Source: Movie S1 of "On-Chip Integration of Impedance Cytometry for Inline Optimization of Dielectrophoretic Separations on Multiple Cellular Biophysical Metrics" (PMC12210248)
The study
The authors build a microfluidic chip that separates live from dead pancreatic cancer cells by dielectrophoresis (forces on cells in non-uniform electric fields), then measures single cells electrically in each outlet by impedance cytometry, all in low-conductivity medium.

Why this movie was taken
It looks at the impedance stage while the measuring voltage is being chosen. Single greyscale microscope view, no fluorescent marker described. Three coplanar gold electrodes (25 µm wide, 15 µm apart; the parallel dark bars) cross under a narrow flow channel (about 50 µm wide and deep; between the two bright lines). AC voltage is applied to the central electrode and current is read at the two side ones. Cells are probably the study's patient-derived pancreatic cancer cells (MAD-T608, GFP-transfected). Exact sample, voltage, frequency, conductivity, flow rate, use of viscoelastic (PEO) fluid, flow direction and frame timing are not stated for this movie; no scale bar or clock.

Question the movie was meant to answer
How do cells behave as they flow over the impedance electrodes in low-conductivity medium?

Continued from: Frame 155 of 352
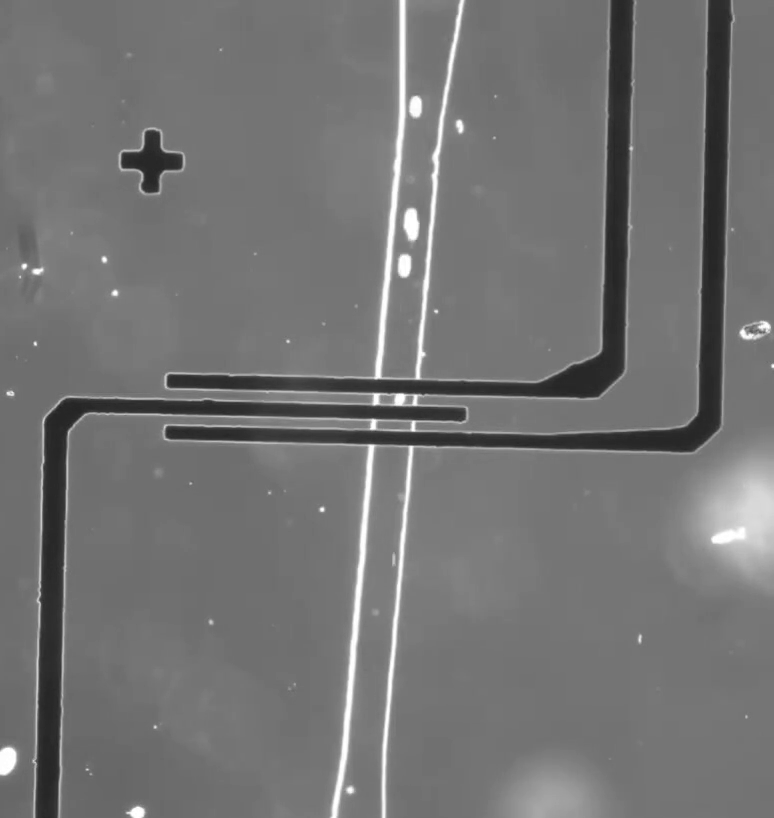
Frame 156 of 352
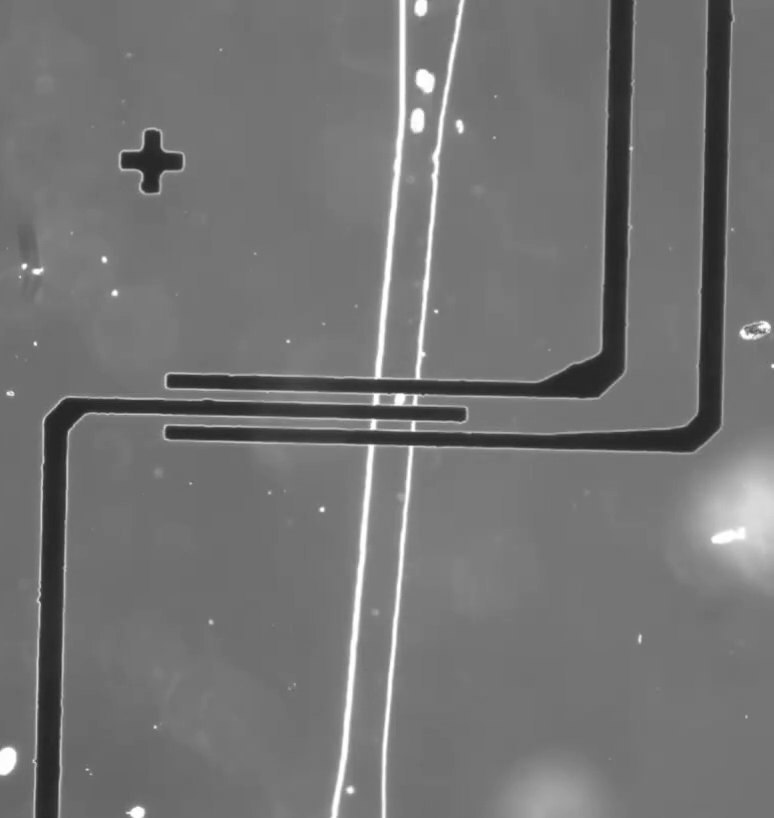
The held cell stays put while drag carries the other three away, so capture now looks specific to this cell rather than a traffic jam. Its outline between the central and upper electrodes is unchanged over a fourth frame interval, with no neighbour left to wedge it. Positive dielectrophoresis remains a likely cause, but adhesion to the floor, perhaps after the field pulled the cell down, would look the same. While it remains, it should offset the impedance baseline on that side.

The two rear bodies each advanced about 225 µm, but the leader, now partly out of view, probably only about 150 to 160 µm. It has reached the widening far end of the channel, where the same flow spread over a larger cross-section must slow, so the cells bunch up without needing any field effect. The probable doublet also looks shorter, broader and tilted. Decelerating flow and shear could turn it this way, and slower travel would reduce its motion blur.

The thin streak is no longer visible; the metal may be hiding it.

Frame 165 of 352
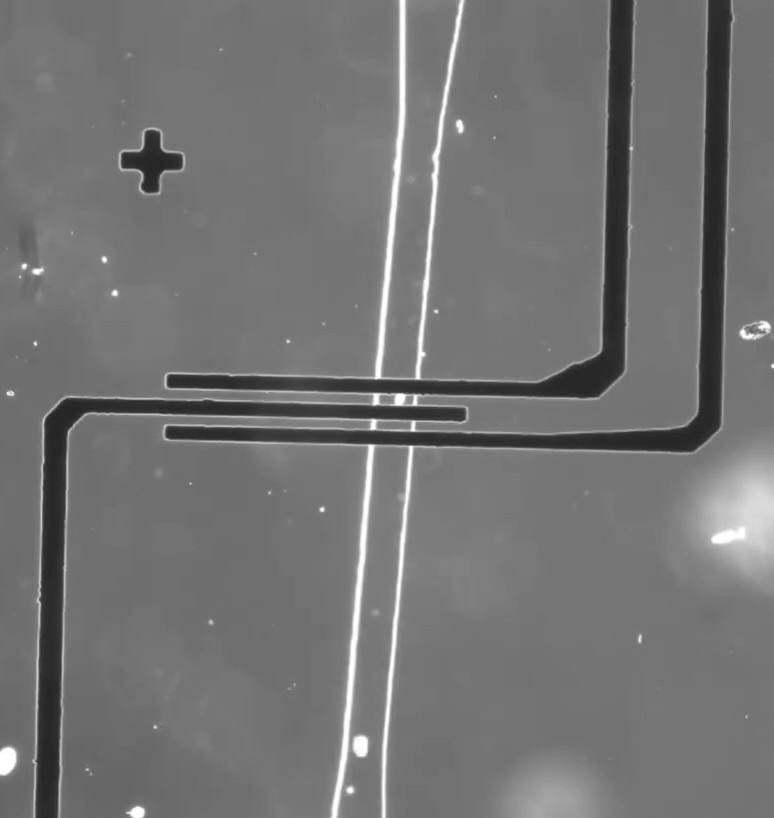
The captured cell remains anchored while drag clears the rest of the burst. It keeps the same place and outline between the central and upper electrodes, now over about 13 frame intervals, whereas its former companions have left through the far end and thin streaks cross the array without sticking. This rules out a brief delay or jam. Positive dielectrophoresis remains likely, but adhesion alone would look the same.

The cell shows no visible swelling, rupture or turning, though some of it may be hidden by metal and its membrane's integrity cannot be seen. As long as it stays, it probably biases the current on that side.

A new body, about 23 by 33 µm, has entered roughly 480 µm upstream. Its crossing will test whether another cell slows, sticks or dislodges the first.

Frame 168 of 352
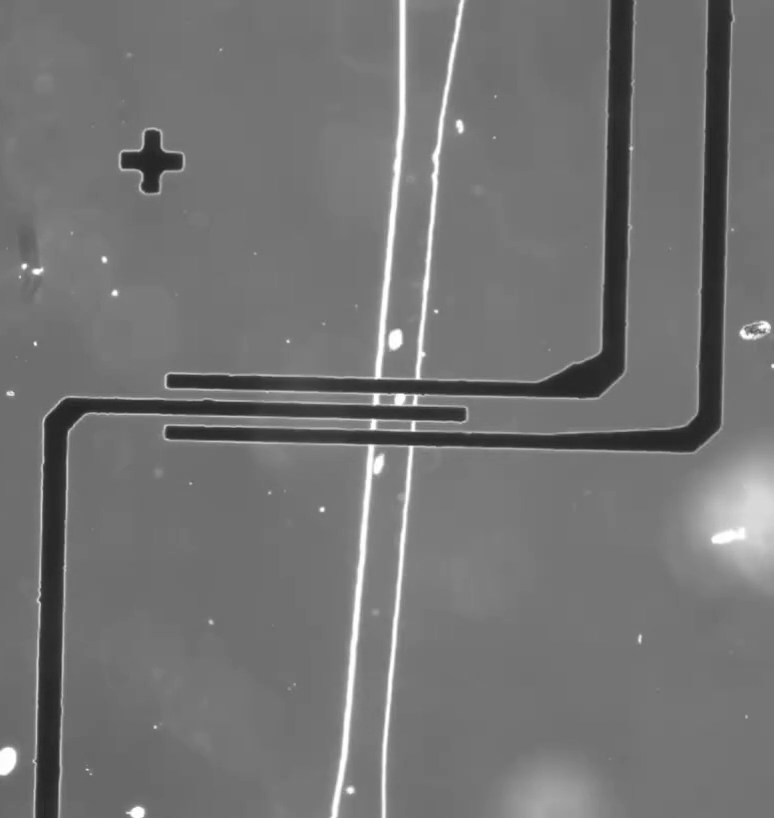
Another cell escapes capture but slows across the electrodes. The body entering last time advanced about 240 µm, then 225 µm, then only about 165 µm as it crossed, and now lies about 40 µm beyond the upper electrode. A thinner follower kept a near-steady 210 to 220 µm per frame, so uneven timing or a drop in overall flow, suggested earlier, does not explain this slowing. Positive dielectrophoresis could have drawn the crossing cell toward the slower flow near the floor. Alternatively, the held cell may obstruct or divert the flow locally.

The held cell keeps its place and outline, now over about 16 frame intervals, so passing traffic neither dislodges it nor necessarily sticks to it. The new cell passed to one side, staying at nearly the same position across the channel.

The follower, roughly 16 µm wide, travels close to one wall and has tilted, as expected from shear there. Now about 13 µm short of the lowest electrode, it will test whether slowing repeats.

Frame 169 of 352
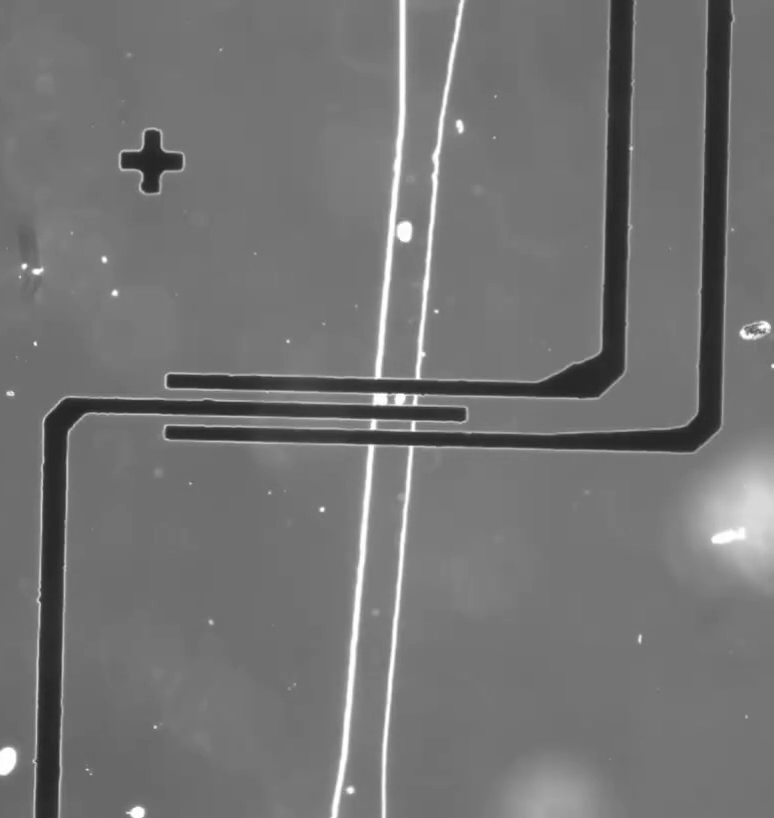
Slowing over the electrodes repeats, and a second cell may be about to be captured. The follower, which had been advancing 210 to 220 µm per frame, covers only about 100 µm and now lies in the upper gap against the channel wall, about 11 µm from the held cell. It travelled close to this wall before without slowing, so wall drag alone does not explain the change. Positive dielectrophoresis probably draws it toward the floor, though diversion or partial blockage by the held cell could contribute. The first captive also advanced unusually little just before it stopped, in this same gap. The next frame must show whether this cell stays.

The cell that escaped is carried on, but covers only about 170 µm although it is now clear of the array. It may have been left in slower flow near the floor. Frame spacing has been uneven before, however, and no free particle is in view to check it, so slowing that outlasts the crossing is not established. Even a short interval would not explain the follower's lag, which is greater still. The held cell keeps its place and outline. If both stay, the current on that side will be further biased.

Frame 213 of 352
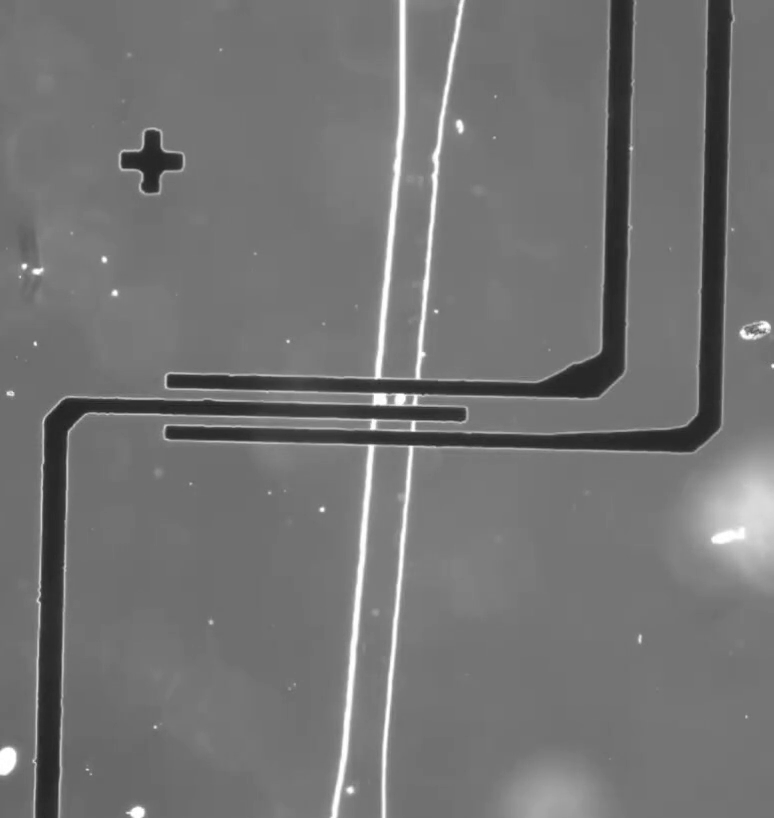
The follower has been captured: it has stayed in the upper gap against the channel wall for 44 frame intervals, while the first captive keeps its place beside it after about 60. Two cells stopping in the same gap makes chance sticking less likely and favours positive dielectrophoresis, although a sticky patch or adhesion after contact could still be holding them. The upper gap is the downstream one, so cells are probably drawn toward the floor while crossing the first gap, then caught in the second once they are low enough for attraction to beat drag.

The cell that escaped covers about 330 µm in the first frame of this interval and then leaves. Averaged with its short step before, that is ordinary free speed, so its slowing was probably confined to the array.

Thin, faint streaks cross the array and none accumulates. This fits a force that grows with particle volume, so debris escapes more easily than whole cells. No new cell-sized body was seen, so further capture went untested.

The captives show no clear swelling or rupture, though membrane damage could be invisible. While they stay, they probably unbalance the two side-electrode currents.

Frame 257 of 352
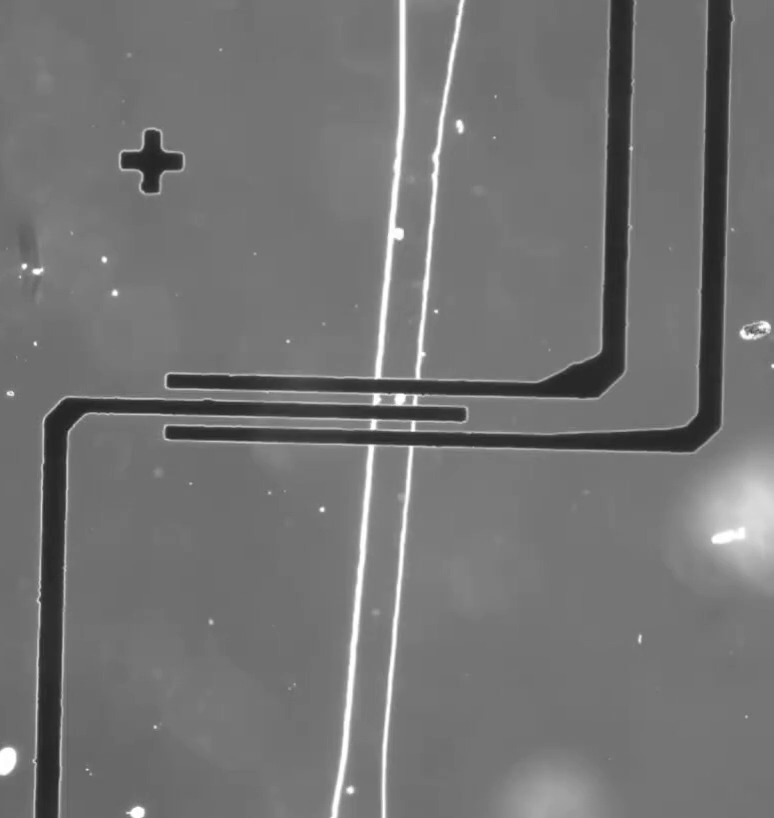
Capture proves reversible: after about 85 frame intervals, the cell against the channel wall lets go within two frames, while the first captive stays. Its exposed part first thins toward the downstream electrode; one frame later a cell-sized body lies just beyond that electrode on the same side and the gap is nearly empty. The body is the released cell, since nothing comparable had approached from upstream.

The freed cell keeps close to the wall and advances only about 80, then 105 µm per frame, less than half the usual speed of cells in mid-channel but increasing. It is probably rolling or drifting close to the wall and floor and lifting gradually into faster flow. Its slower travel leaves it compact, about 18 µm across, with little motion blur.

A protrusion of about 4 µm stays at the wall where the cell had been. It was not there before the cell was captured, so it may be membrane or a bleb torn from it, or debris trapped beneath it.

Why it let go is not shown. Failing adhesion, weakening polarization as ions leak, or a small change in voltage or flow could each free the less secure of two cells first. The imbalance in side-electrode currents should now be smaller.

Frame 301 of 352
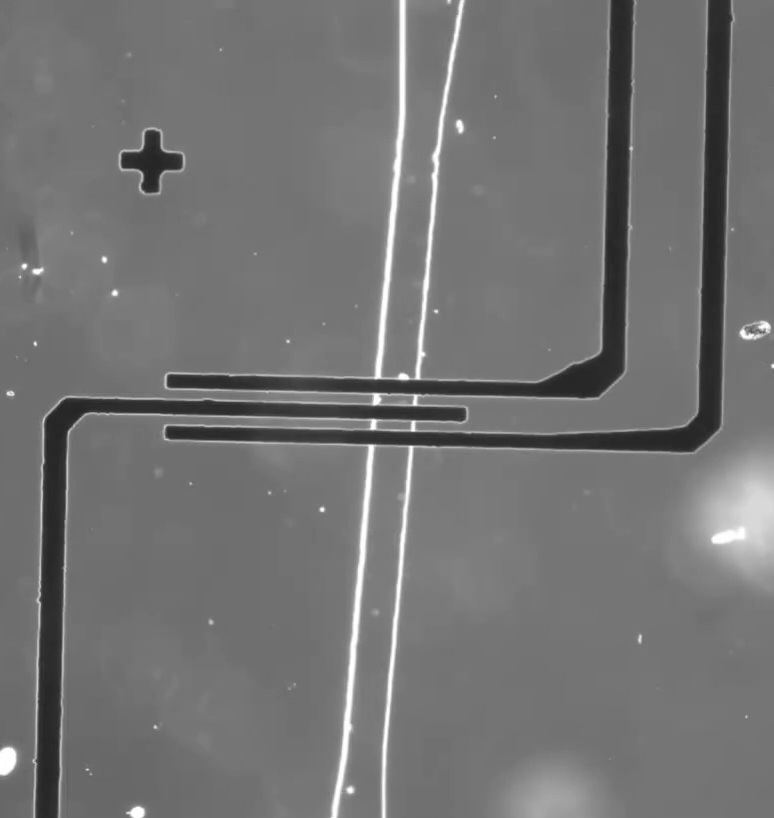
The first captive has come loose from the upper gap and crept downstream, without escaping. About 12 frames after its neighbour let go, it begins to slide toward the upper electrode, and within about five frames it has passed from view under or over the metal. A small bump then appears past the outer edge of that electrode in the same lane, pauses for several frames, jumps forward and grows to about 17 µm wide and 9 µm out, then stops by the end of the interval. The continuous disappearance and reappearance make it almost certainly one cell. It averaged roughly 1 µm per frame against about 220 µm for free cells, and its halting progress suggests rolling or sliding along the floor, gripped by weakened dielectrophoresis, adhesion or both. The outer edge also concentrates field and may be slowing it again.

With the gap cleared, its bias on the current should shrink. The wall protrusion persists. The neighbour freed earlier speeds up to about 130 to 140 µm per frame and leaves downstream.

Two losses so close together, after roughly 85 and 115 frames of holding, make a shared cause plausible, such as a fall in voltage or a rise in flow. Passing debris does not move clearly faster than before, so a rise in flow is the weaker option. Independent loosening remains possible.

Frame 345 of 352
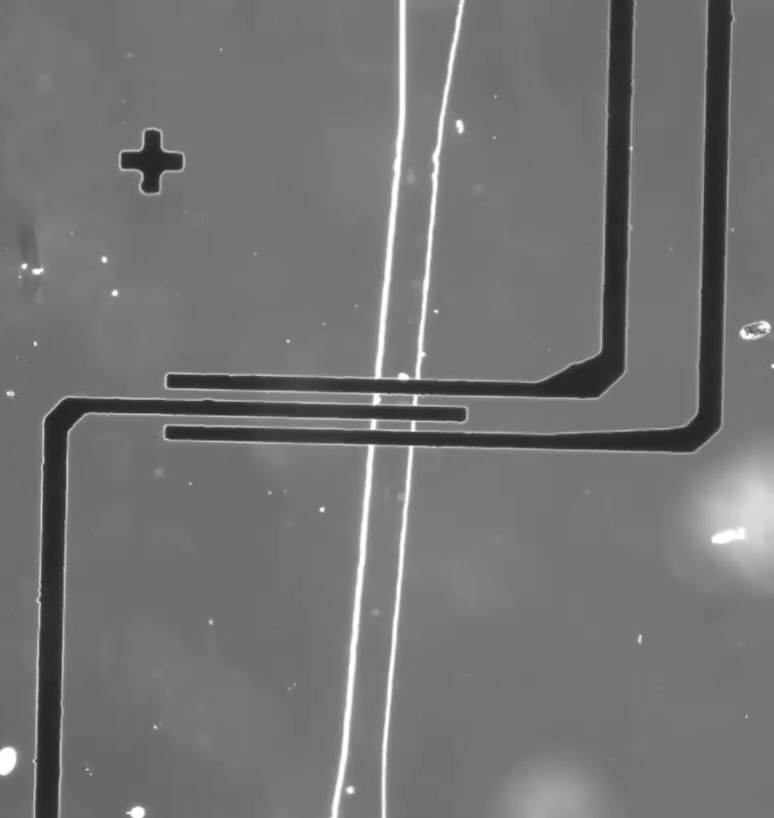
The first captive appears to have been caught again, this time at the outer edge of the upper electrode. It keeps its place and exposed size, about 17 µm wide, for 44 frame intervals; at its earlier creep of about 1 µm per frame it should have moved roughly 40 µm clear. Its exposed outline now leans slightly to one side, so it may have rocked or deformed in place.

An electrode edge concentrates field, so positive dielectrophoresis could hold the cell here, although the outer edge should be weaker than the gap-facing one. That makes added adhesion likely, and a steadily falling voltage or rising flow a less convincing explanation for both releases.

Outside the gap, the cell should disturb the measured current less. The wall protrusion persists, probably stuck. Small particles, up to about 10 µm wide and smeared along the flow, cross the whole array at about 190 to 265 µm per frame and show no lag over it, even one that passes close to the wall. They are probably debris or small fragments, which fits a force that weakens with particle volume. No whole cell arrives, so its capture goes untested.

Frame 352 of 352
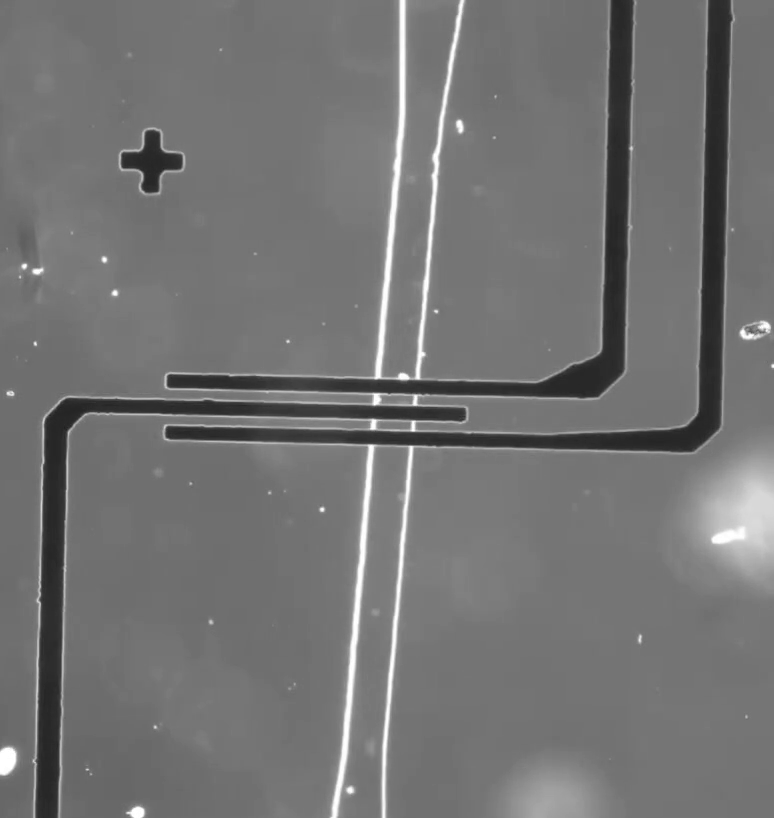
The recaptured cell stays anchored at the outer edge of the upper electrode, with the same place and exposed outline over these last seven frame intervals, about 51 since its creep ended. Its balance of drag against attraction, adhesion or both is therefore stable. The slight lean noted before has not progressed, so the cell shows no ongoing rolling or spreading. The wall protrusion in the upper gap is also unchanged, and no new cell-sized body is seen crossing. Only a faint body, probably debris or out of focus, appears upstream in the last frame.

Across the movie, most cells were carried over the electrodes, several slowed there, and two stopped in the downstream gap before being displaced. Positive dielectrophoresis in low-conductivity medium remains the likeliest cause of capture, probably with some adhesion. No voltage change is shown, so the two cannot be separated. Such retention would disturb the impedance baseline, which would favour a lower voltage or faster flow.

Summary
Flow drag carries suspended cells, probably pancreatic cancer cells, across three electrodes from the lowest to the uppermost. An intact cell's conductive interior, behind a thin membrane, can be more polarizable than low-conductivity medium, so the field may pull it toward electrode edges (positive dielectrophoresis). Times are frame numbers.

Small particles show the flow direction from 4 onward and cross freely throughout. One cell crosses at 43–47 without clear slowing. A larger body, probably a doublet, crosses at 70–74 and slows over the array. A burst of four enters from 149; its leader is held in the downstream gap from 152–153 while its companions move on by 156. Another cell slows but escapes at 168–170. Its follower is caught in the same gap at 169. That second captive lets go at 254–255 and drifts off along the wall, leaving a small protrusion. The first slides out of the gap at 266–271 and creeps over the metal at about 1 µm per frame, against roughly 220 µm for free cells. It is then held at the outer electrode edge from about 299 through 352.

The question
Partly answered. Of eight cell-sized bodies followed across the electrodes, six were carried through and two stopped in the downstream gap. Of the six, one showed no clear slowing (43–47), several lagged over the array (72–73, 152–154, 167–168), and the last of the burst did so little if at all. Frames 152–153 and 168–169 show the captures, and 213 shows both cells still held. Frames 254–299 show their displacement, and 299–352 the renewed hold. So cells can slow and be retained over these electrodes, probably by positive dielectrophoresis with some adhesion. The cause is not proven: no voltage change, field-off period or higher-conductivity comparison is shown, the metal hides part of each crossing, frames are unevenly spaced in time, and viability is unknown. Effects on the impedance signal are inferred, not seen.

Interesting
First, both captives stopped in the downstream gap and none in the upstream one. Cells may sink toward the floor over the first gap and be caught in the second. Confidence is moderate, with only two captures; a sticky patch is possible. Reversing the flow, imaging from the side and switching the voltage off would test this.

Second, two neighbours held for roughly 85 and 115 frames began to lose their hold only about 12 frames apart, and one was held again. A shared change, such as a fall in voltage, or independent loosening could explain it. Ion loss is possible but may be too slow: in other work, 44% of cells became unresponsive to a related field-based manipulation only after a 4 h exposure to low-conductivity sucrose [PMC8645848]. The frame interval here is unknown. Confidence is low. A recorded voltage log, with propidium iodide and retained cytoplasmic GFP, would separate these.

Third, a protrusion of about 4 µm stays at the wall from the moment the second captive leaves, through 352, and was absent before that cell arrived. It could be a bleb or membrane fragment torn from an adherent cell, or debris trapped with it. Confidence is low. Membrane dye, high-magnification imaging and a non-adhesive coating would distinguish these.

